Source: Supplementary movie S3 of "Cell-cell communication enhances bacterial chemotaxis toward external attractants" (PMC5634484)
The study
The authors load motile E. coli into microfluidic chambers (about 1 mm by 1 mm, about 10 µm deep, with micropillars), each joined to a wide main channel by one narrow inlet (5 µm wide, 40 µm long). They then pump attractant through the main channel, so a gradient forms in the chamber, highest at the inlet corner, and film the cells.

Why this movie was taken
It shows the Δtsr mutant (HCB317, derived from RP437), which lacks the Tsr chemoreceptor but keeps Tar, the aspartate receptor, for comparison with wild type. Cells constitutively express YFP and appear white on black. One chamber is shown; the inlet appears to be at lower right, the main channel along the bottom and the nook at upper left (orientation inferred from the frames). Chambers are usually prefilled with 10 µM aspartate; the exact medium and aspartate dose in this movie are not stated. Clock in h:min:s, 0 to 1:30:00, 30 s per frame. No scale bar.

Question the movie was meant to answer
How do the number and distribution of Δtsr cells in the chamber change over time in an aspartate gradient?

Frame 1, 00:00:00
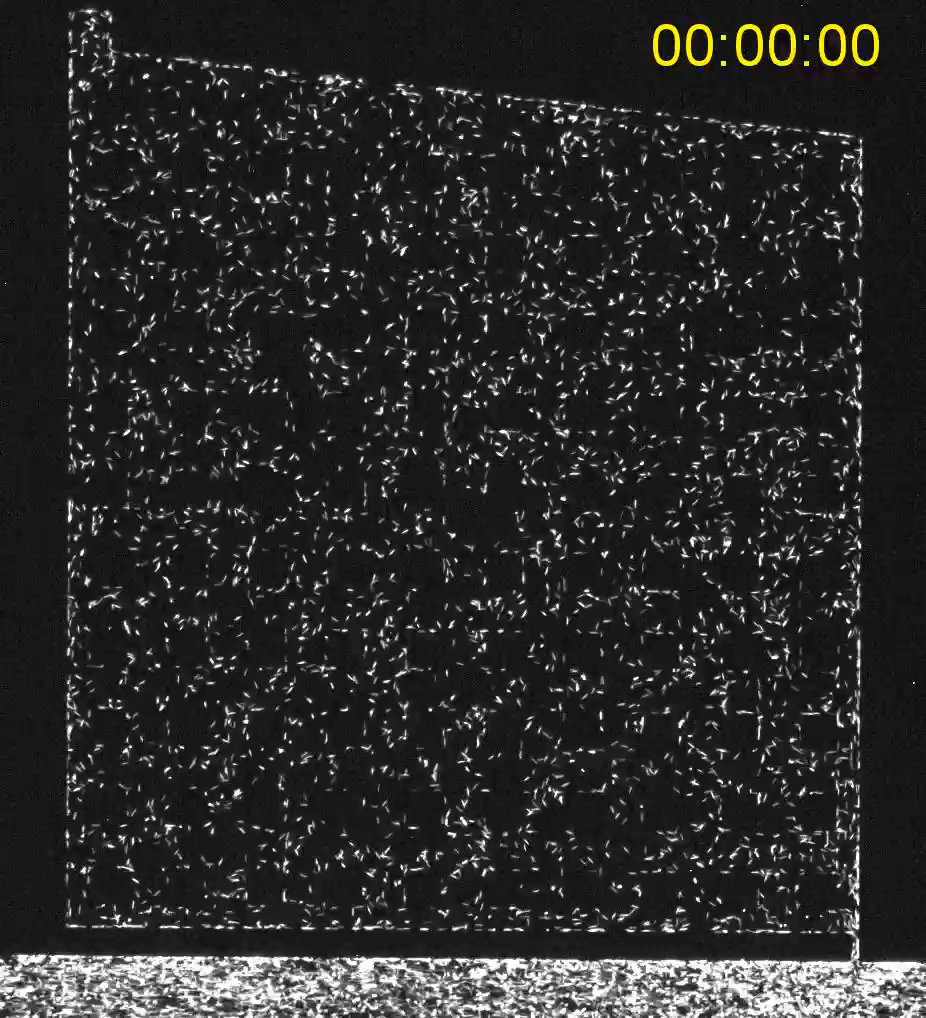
The chamber holds a population of E. coli, about 2,800 resolvable cells, each able to swim by rotating its flagella. In E. coli generally, counterclockwise rotation bundles the flagella for a run, and clockwise rotation of one or more motors causes a tumble that reorients the cell. Receptors set the tumble rate through the kinase CheA and its messenger CheY-P. Aspartate binding to Tar lowers CheA activity, so runs up the gradient lengthen, while receptor methylation resets sensitivity over seconds to minutes. These Δtsr cells lack the abundant serine receptor, which is also known to contribute to sensing of AI-2, pH and energy state. The test is therefore how the population moves when Tar must carry most of the chemotactic signal, with an aspartate source at the inlet corner.

At time zero the YFP-expressing rods occupy the whole chamber at nearly even density and in mixed orientations. The exception is a small crowd within about 0.1 mm of the inlet, roughly one and a half times the density elsewhere. Cells also fill the inlet and pack the main channel, so this crowd is probably the tail of loading, with cells still swimming in, rather than a response to aspartate, whose flow has probably not yet cleared the channel. Many cells line the walls, as swimmers commonly do near surfaces, so this need not reflect chemotaxis. A single frame cannot show swimming.

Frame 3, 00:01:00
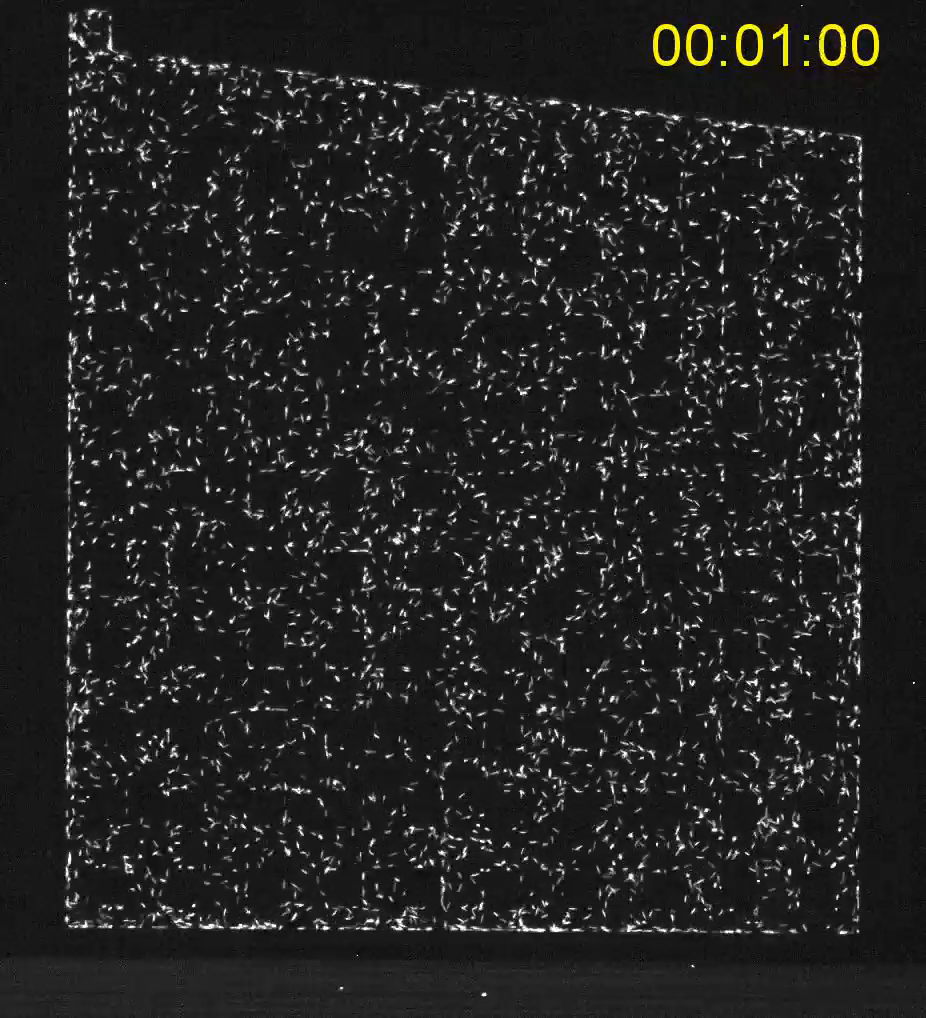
The flow has replaced the bacterial suspension in the main channel, so attractant can now start entering the chamber, but the Δtsr cells have not yet gathered in response. By 30 s the dense channel population has become faint flow streaks, and by 1 min few cells remain there. The inlet still held cells at 30 s and looks empty at 1 min. They may have swum out and been swept away, moved inward or been pushed by a brief pressure change; the frames cannot separate these.

Inside, the rods have taken new positions and orientations, as expected of swimming cells. The small crowd at the inlet corner has shrunk to near the chamber average, from about 47 cells within roughly 0.1 mm to about 31, while the total stays near 2,800 to 2,900. With the channel no longer supplying cells, random swimming probably spread that crowd out; this is opposite in direction to gathering at a source. A small molecule like aspartate would diffuse only a few hundred micrometres in a minute, and the narrow inlet limits supply, so most cells have probably met little gradient.

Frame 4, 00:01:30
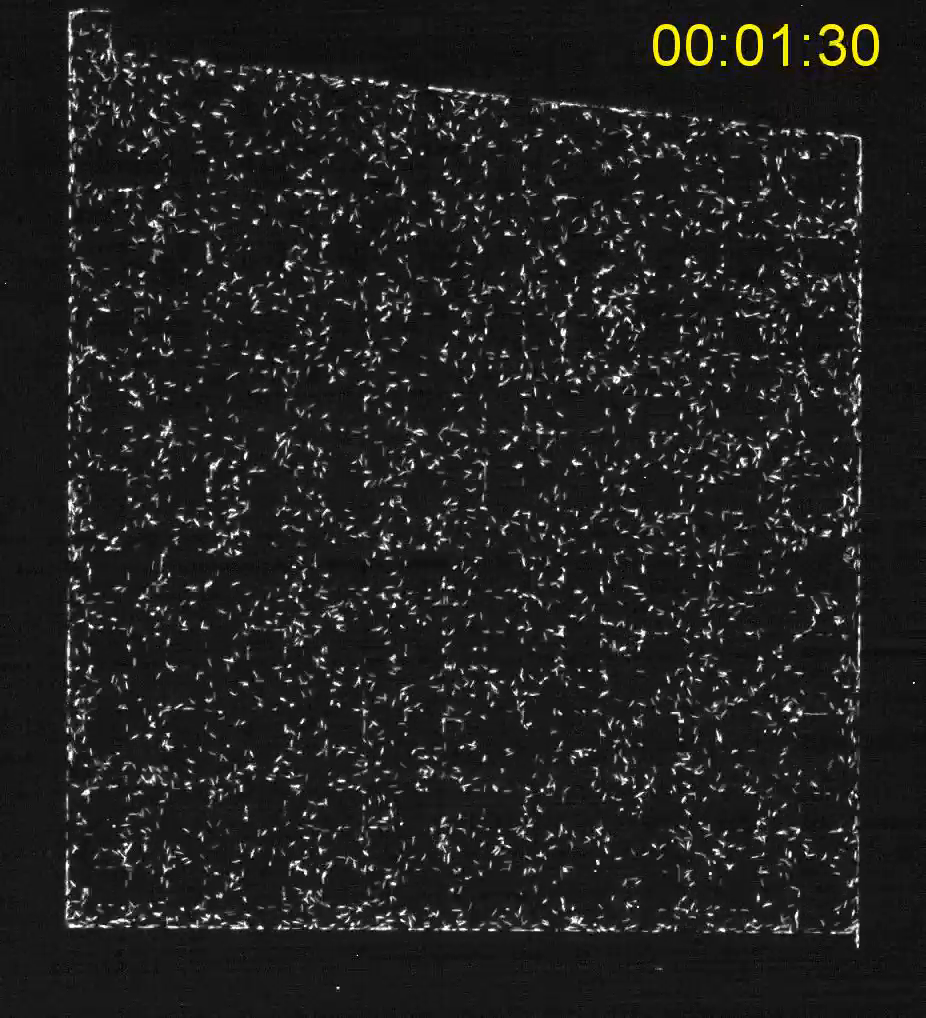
The Δtsr population is still mixing without sorting itself along the chamber. Between the two frames the rods have exchanged positions and orientations so thoroughly that individuals cannot be matched, as expected for cells that swim and tumble for 30 s. Yet their density remains broadly even from nook to inlet side, with no obvious change in total number. Local clusters and gaps have dissolved and re-formed elsewhere, consistent with chance fluctuations. The nook holds fewer cells in its interior, but so small a space can vary this much by chance.

The inlet, which looked empty at 1 min, now has a short line of cells at its mouth. They may be leaving toward the attractant, or simply following the wall into the opening; one frame cannot distinguish these. Swimming E. coli typically spread only a hundred or so micrometres by random walk in 30 s, so even a Tar-driven bias would probably need minutes to reshape a chamber this wide.

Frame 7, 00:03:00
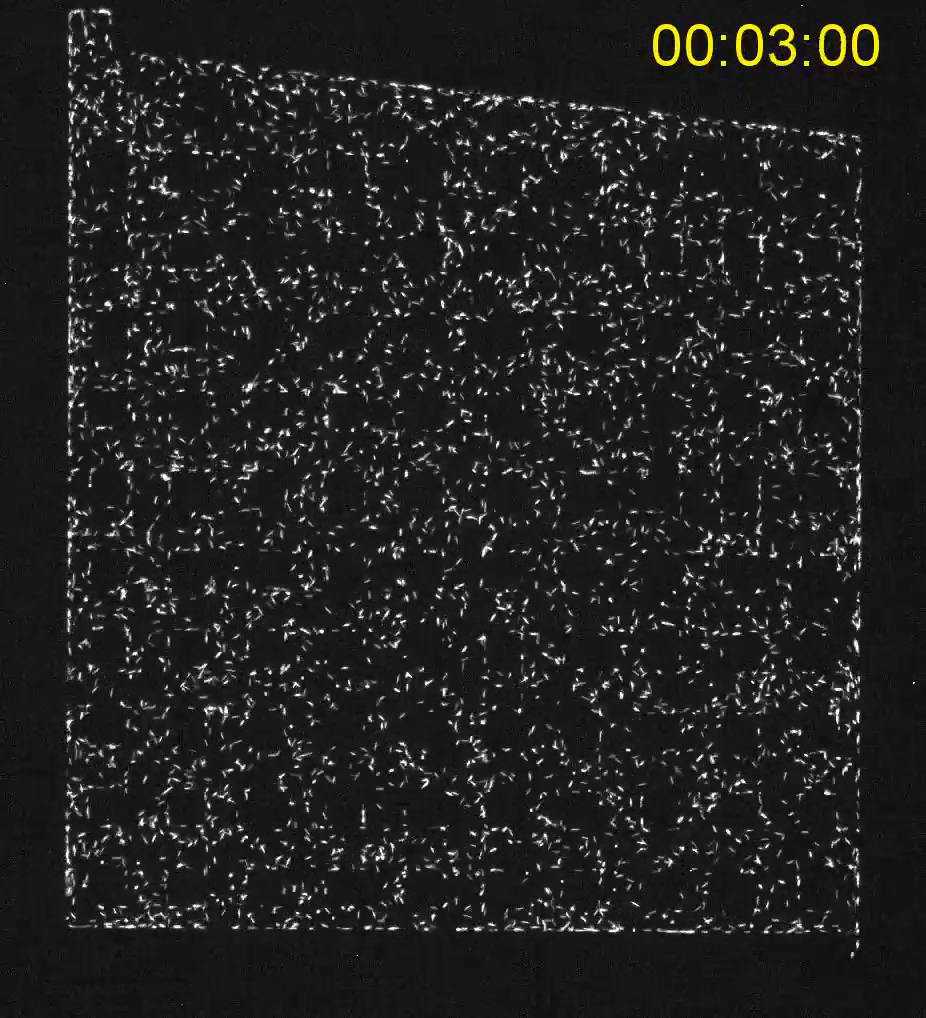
The Δtsr cells are still mixing across the chamber, with no visible net drift toward the aspartate source. Over 90 s they keep trading places, yet density stays even from nook to inlet side. The quarter-millimetre around the inlet holds about 4% of the cells, close to its share of the area, and the total stays near 2,900.

Cells do enter the inlet, but intermittently: the short line persists at 2:00, is gone by 2:30, and at 3:00 two cells sit farther along it. Some probably leave and are swept off, though 30 s sampling cannot show direction or separate Tar-guided exit from wall-following. So few cells would hardly alter the total.

From the stated geometry I estimate that one such inlet would take hours to fill the chamber with aspartate, so the gradient far from it could still be shallow. But a shallow gradient is not necessarily a useless one: in the study's wild-type movie, cells already crowd toward the inlet side within 2.5 min of flow. If the stimulus here is similar, the missing response reflects what Δtsr cells cannot sense or relay, rather than simply too little time.

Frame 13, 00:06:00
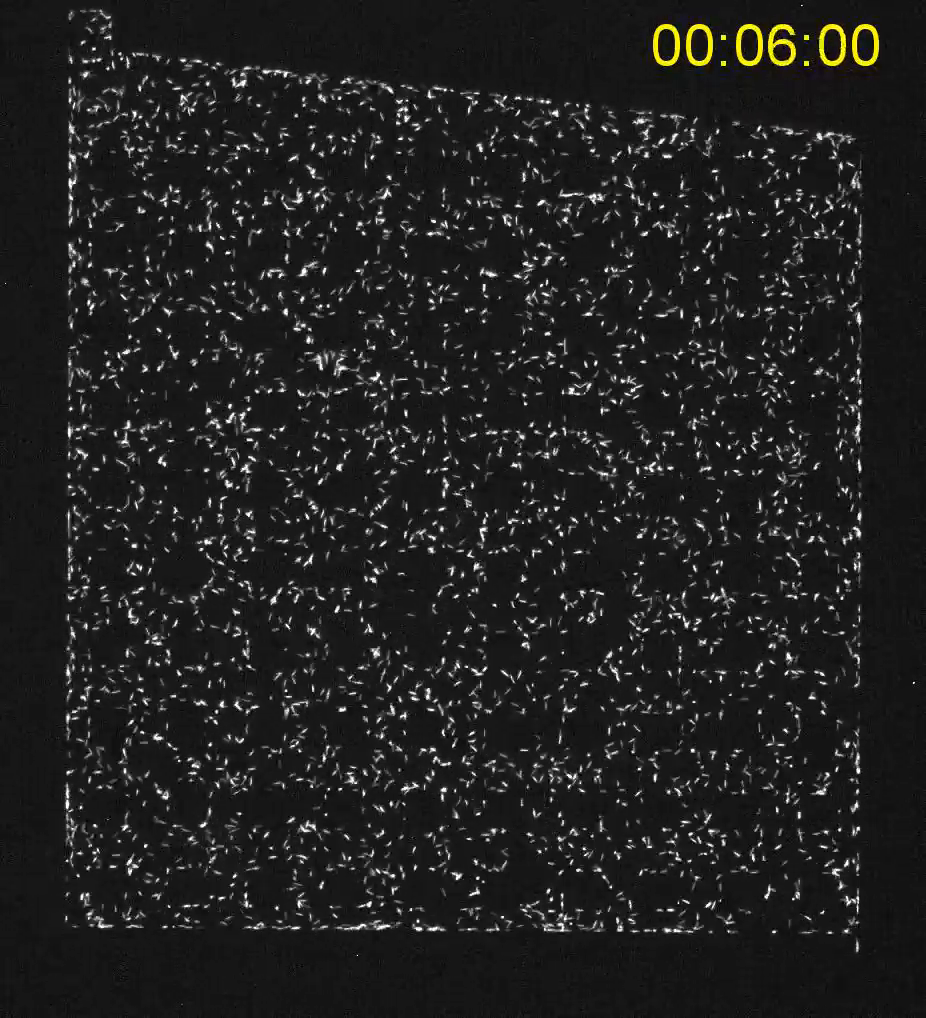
The Δtsr population still behaves as a well-mixed swimming suspension, with Tar producing no visible net migration by 6 min. Every 30 s the rods take new positions and orientations. Local groups, such as the tight one now on the nook side of the chamber, form and disperse without growing, so they look like chance encounters rather than aggregation. Density stays even, the inlet corner gains no lasting excess, and the total is still about 2,900.

A cell or two keeps appearing at the inlet mouth, consistent with a small exchange or loss there, though their direction remains unresolved.

Three minutes of run-and-tumble swimming would typically carry E. coli a few hundred micrometres, so a strong chamber-wide bias should have begun to show. Wild-type cells show one in the study's companion movie: by 6:30 of flow nearly 40% of their fluorescence lies within a quarter-millimetre of the inlet, against 4 to 5% here. Tsr therefore probably supplies much of the normal collective response. Cells taking up aspartate, or Tar adapted to prefilled aspartate, could still make this particular stimulus weaker, and because the dose and medium of the two movies are not known to match, the comparison is suggestive rather than strict.

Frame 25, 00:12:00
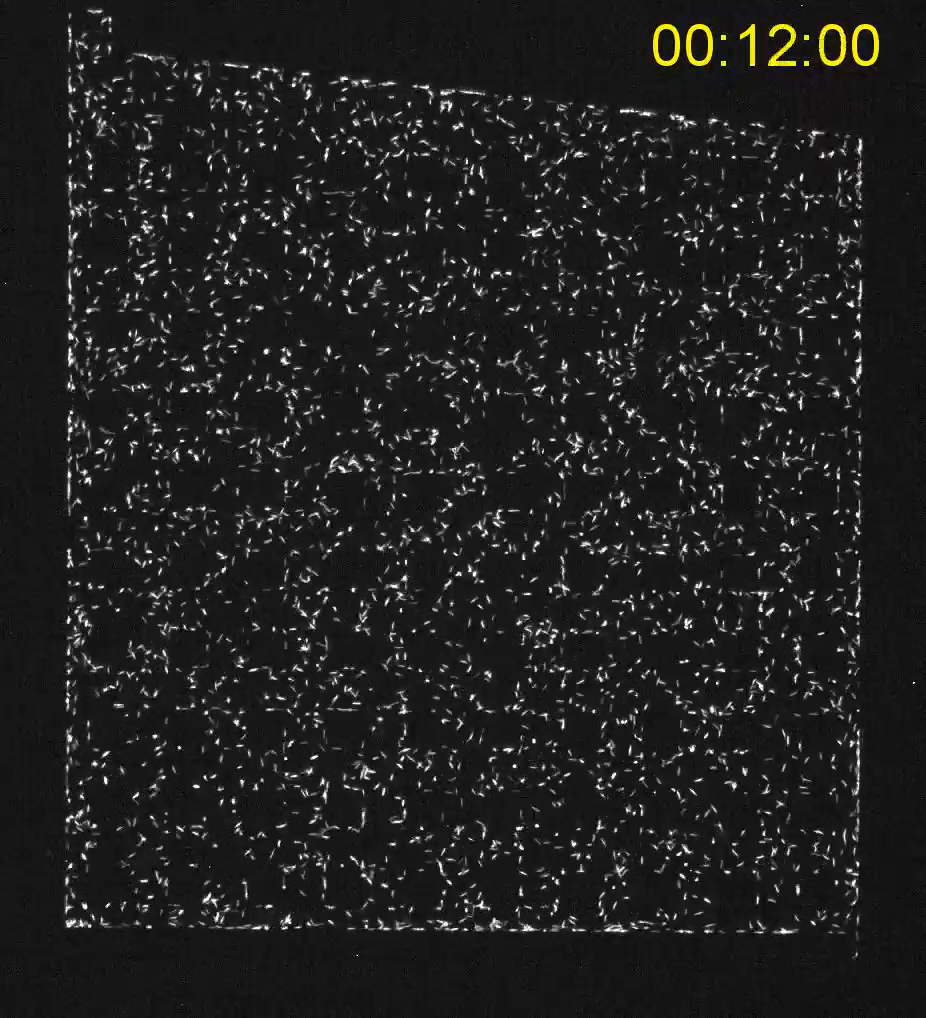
The Δtsr cells remain motile and evenly mixed at 12 min, but the population has begun to shrink. Resolved cells fall from about 2,900 to about 2,740, some 5%, having barely changed in the first 6 min. The rods keep taking new positions, and the tight group seen at 6 min on the nook side had dispersed by 7 min. Another small group now sits elsewhere, supporting the chance-encounter reading. No excess forms at the inlet corner or in the nook.

Unbiased swimming typically spreads E. coli roughly half a millimetre or more in six minutes, so travel time alone does not explain the even distribution. Any Tar-driven drift is probably too weak to overcome this random spreading, whether because the gradient is shallow or the response small. In the study's wild-type movie, four-fifths of the cells have gone by 10:30.

A few cells still sit at the inlet mouth, the likely way out. With an opening this narrow, I estimate that random leakage would remove only about 1% over this interval, so the loss already suggests that cells reach the mouth more often than chance, by following walls, by Tar guidance, or both.

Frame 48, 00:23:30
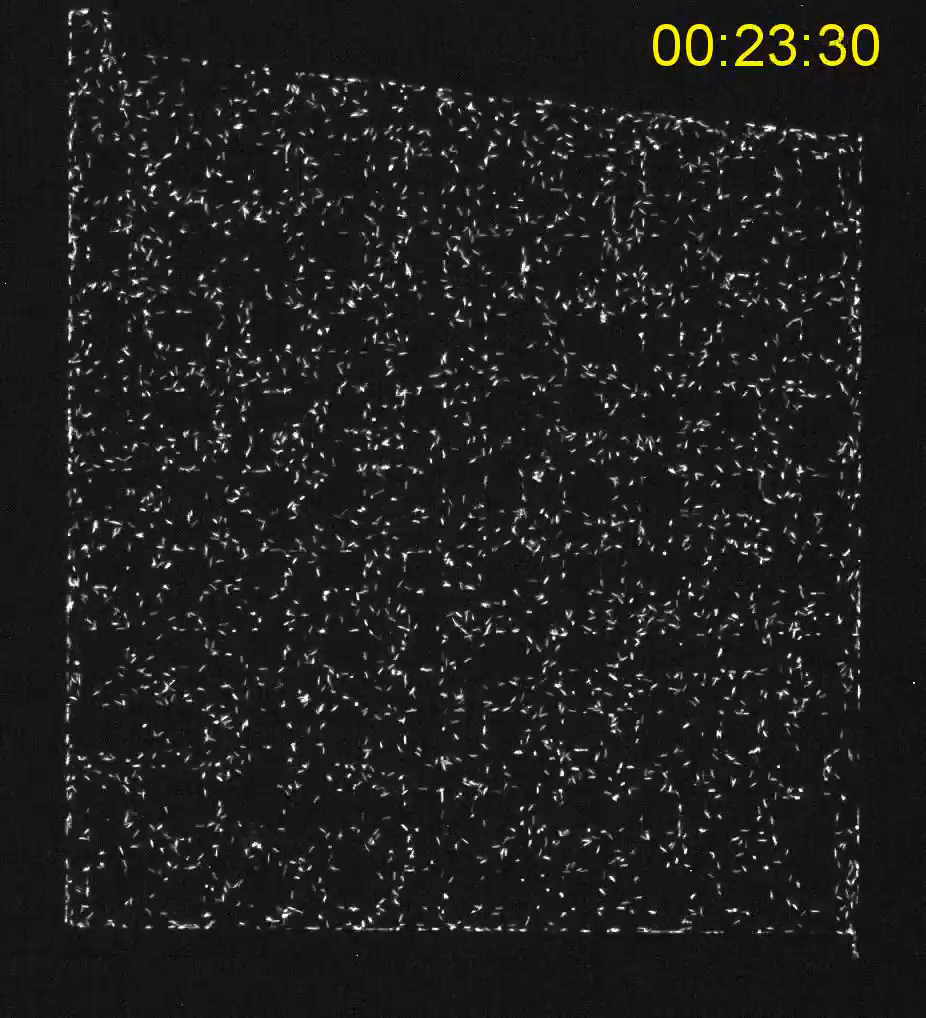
The Δtsr population is now clearly thinning, though it keeps mixing without sorting toward the aspartate source. Resolved cells fall from about 2,740 at 12:00 to 2,460 at 23:30, roughly 25 per minute or 1% of the population each minute. The remaining rods keep the same brightness and apparent size, so dimming or lost focus is unlikely to explain it. They reshuffle throughout, and the group seen at 12 min has dispersed. Density stays even from nook to inlet side.

In E. coli generally, unbiased swimming evens out a chamber this size in roughly 5 to 10 min. Here density fluctuations relax over minutes, implying random spreading of about 500 µm²/s, so this flat profile is probably close to a balance between that spreading and any Tar-driven drift. I estimate that it limits average drift to a few tenths of a micrometre per second, small beside typical run speeds near 20.

The loss is several times what I estimate for random leakage at bulk density. Exit through the inlet, with swimming refilling the space near it, is the likely cause. A line of cells now extends along the inlet, with more along the adjoining wall. This is the clearest inlet occupancy since the flow cleared the channel, but needs to persist before it counts as accumulation.

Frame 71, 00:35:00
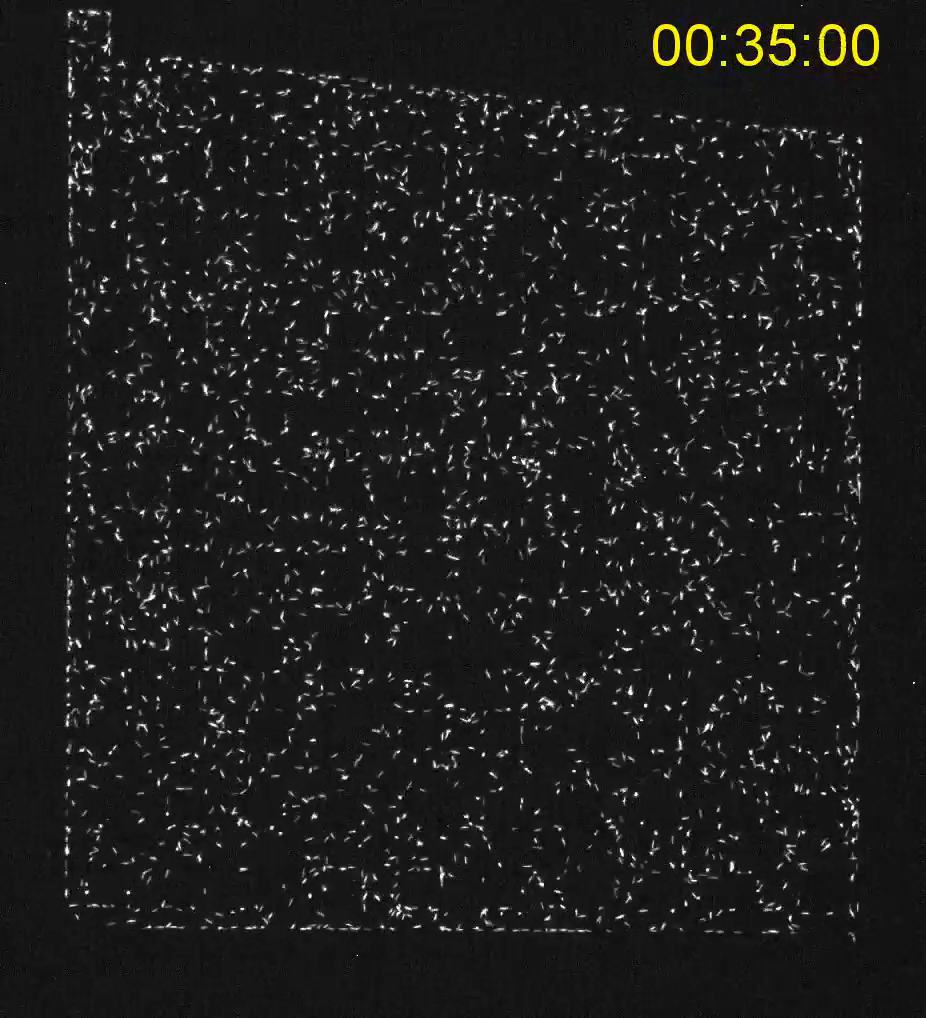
The Δtsr population continues to thin steadily, while its cells stay nearly evenly spread. Resolved cells fall from about 2,460 to 2,160, or 12%, on the nook side as well as toward the channel. Mixing shares losses at the inlet across the whole chamber in this way, so an even profile does not rule out exit.

The line of cells along the inlet at 23:30 did not persist. It was gone by 25:30, returned at 27:30 and had dwindled to a cell or two by 35:00, so it was intermittent traffic rather than accumulation. This traffic is nevertheless enough: the inlet shows about one cell at a time, and if each is leaving at swimming speed, spending two or three seconds in view, that carries the measured 25 or so cells per minute. A tight group seen mid-chamber at 33:00 has also loosened, again without growing.

I estimate that unbiased leakage would remove only about 2–3% over this interval. Something must therefore bring cells to the mouth more often. Wall-following could supply much of it, because one side wall runs straight into the inlet, and Tar may add guidance where the gradient should be steepest. The frames do not separate these.

